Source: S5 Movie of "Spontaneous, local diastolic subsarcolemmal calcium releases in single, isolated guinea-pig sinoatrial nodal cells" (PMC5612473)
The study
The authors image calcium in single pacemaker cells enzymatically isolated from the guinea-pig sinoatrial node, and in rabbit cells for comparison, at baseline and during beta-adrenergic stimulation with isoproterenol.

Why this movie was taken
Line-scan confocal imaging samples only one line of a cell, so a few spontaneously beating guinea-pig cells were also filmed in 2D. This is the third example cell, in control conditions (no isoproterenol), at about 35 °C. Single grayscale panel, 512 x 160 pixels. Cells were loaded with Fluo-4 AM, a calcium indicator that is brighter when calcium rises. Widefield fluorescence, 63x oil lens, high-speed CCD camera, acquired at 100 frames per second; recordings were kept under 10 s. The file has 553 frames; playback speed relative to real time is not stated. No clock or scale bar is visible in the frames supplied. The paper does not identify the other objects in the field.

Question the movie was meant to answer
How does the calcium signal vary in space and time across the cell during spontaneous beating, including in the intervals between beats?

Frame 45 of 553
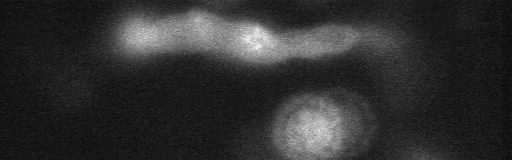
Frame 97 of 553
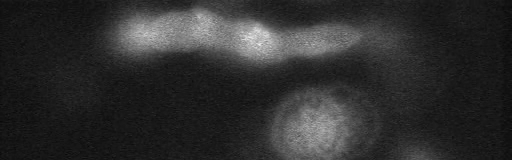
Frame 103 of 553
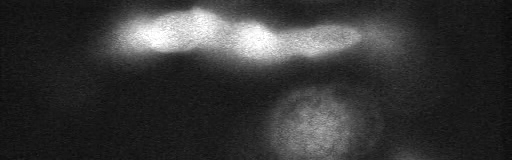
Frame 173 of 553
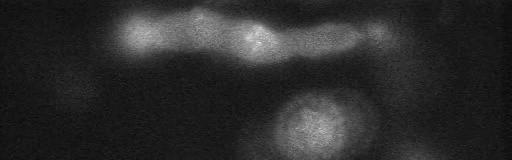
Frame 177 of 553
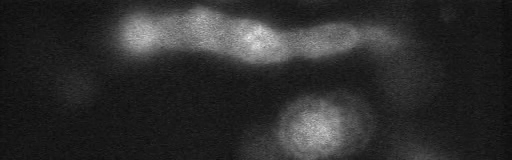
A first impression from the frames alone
A recurrent local calcium release site beneath the lower membrane that also tends to lead the beat. Seen: compact spots jump up at the same place at 44, 331, 411 and 551, about 25-40% above surroundings where measured. The same edge is also ahead of its surroundings just before the jump at 98-99, 255 and 493. Inference: a fixed, unusually excitable cluster of ryanodine receptors, perhaps at a dense junction between sarcoplasmic reticulum and surface membrane. It is unusual that one site is active in the decay, in mid-diastole and immediately before beats.

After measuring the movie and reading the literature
One spot leaks calcium nearly every heartbeat
In one guinea-pig pacemaker cell, a spot about 2.5 micrometres wide under the lower edge released calcium about once per beat, usually just before the beat, but preferred release spots of this kind are already known and this cell has at least one other.

Two limits come first. The tests that would show the cause, receptor labelling and voltage recording, cannot be run on a movie. And under isoproterenol, in the same but shifted and reshaped cell, the site was not clearly found again (2 of 8 cycles).

Pacemaker cells release small packets of calcium beneath their membrane between beats. The first reader saw one place, where the narrow part of this guinea-pig cell meets its middle, light up repeatedly, and proposed an unusually excitable site that tends to lead the beat.

The spot is real. An unbiased search across the cell picked out the same few pixels at eight moments in seven beats: frames 44, 98, 179, 254, 331, 411, 493 and 551. Only three or four of these are clearly separate from a beat's upstroke: 44 during decay, 331 and 551 in diastole, and perhaps 411. Each isolated flash is about 2.5 micrometres wide and one third to one half above its resting brightness; two leave a fading, spreading halo. Even the strict count, three of nine events at one place, is more than chance placement gives (P = 0.018; 0.013 on the in-focus edge alone), while sign-flipped data gave two events in all.

The lead is real but small. Averaged over six beats, the spot is the earliest of 140 places on the in-focus edge, by under one frame (P = 0.02 by mean, 0.05 by median). It is late at one beat (341), level with the rest at the first (25), and at two others (181, 495) the right tip rises far earlier. The tip also flashes repeatedly, at 174, 386, 491 and near two upstrokes. The spot is therefore neither the only active site nor a demonstrated trigger.

The best explanation is a preferred site of local calcium release, about 90% likely. What makes it preferred is untested. Receptor clusters in such cells do differ in size, and large ones have been proposed as hubs, but none are visible here.

The phenomenon is known. In the S3 cell, two fixed places on the authors' scan line fire in 8 and 6 of 9 cycles; S1 gave only weak evidence. The paper plots such a place in S1 Fig and tells readers to choose locations of preferred activity over several cycles. The nearest companion paper displays 'hot spots' and detects releases on the decaying transient. What remains new is a count for one site in one cell.

One loose thread: after firing ten frames before a peak, the spot's beat signal was full-sized; after three or four frames it was slightly smaller. The long lag happened once.

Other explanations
1) Codec or noise, about 3%: against, 2 flipped events, none reported at the site; no duplicated frames; for, the outline at 331 looks blocky. 2) Moving particle or focus change, about 2%: against, no approach path and flanks steady; for, a focus change does occur around frames 90-175. 3) Viewing geometry: the in-focus waist shows releases that out-of-focus parts hide; about 30% as a contributor to apparent uniqueness. Clustering survives when only the in-focus edge is compared (3 of 5, P = 0.013). 4) For the four events 2-4 frames before a peak (98, 179, 254, 493), early calcium-channel entry or triggered release rather than spontaneous release: about 30% for these; it cannot explain 44, 331 or 551. 5) A wave arriving from elsewhere, about 5%: no front reaches the site at 44, 331, 411 or 551.

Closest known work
Nearest: PMC5612473 (source, opened): preferred LCR locations stated and one plotted across cycles in another cell. PMC5500000 (opened, passages): 2D LCR analysis of rabbit and guinea-pig cells with a display of 'Hot spots, i.e. locations of predominant LCR occurrences', LCR duration about 13 ms in rabbit, and LCRs on the decaying transient; same phenomenon. What is left as new is only the measurement for this one cell: which place, how often, and its small average lead. PMC3695077 (opened, passages): LCRs arise in diverse places and merge into the next transient; no fixed site in the passages read. PMC11592670 (opened, passages): larger receptor clusters proposed as initiating hubs, from structure and model. PMC8997967 (opened, passages): Cav1.3 membrane 'hot spots' in mouse, no LCR link in the passages read. PMC8063038 (opened, keyword search only): nothing on recurring sites.

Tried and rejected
Duplicates and blending: no duplicates, neighbouring noise uncorrelated, so the stated 277 distinct frames was not reproduced. Timing: S3 cycles of about 54 frames match about 0.54 s in S1 Fig, so 10 ms per frame is likely there and only assumed for S5. Whole-cell residual detection in S1 was motion-dominated (233 real, 217 flipped) and in S6 heavily so (162, 83) and was discarded. The contour scan missed S3's visible recurrent sites (15 real, 12 flipped); the paper's own scanline recovered them, so contour-scan absences are not counted. Lead values at x about 395 (mask end, out of focus) were ignored. The first clustering test mixed in upstroke events and was replaced.

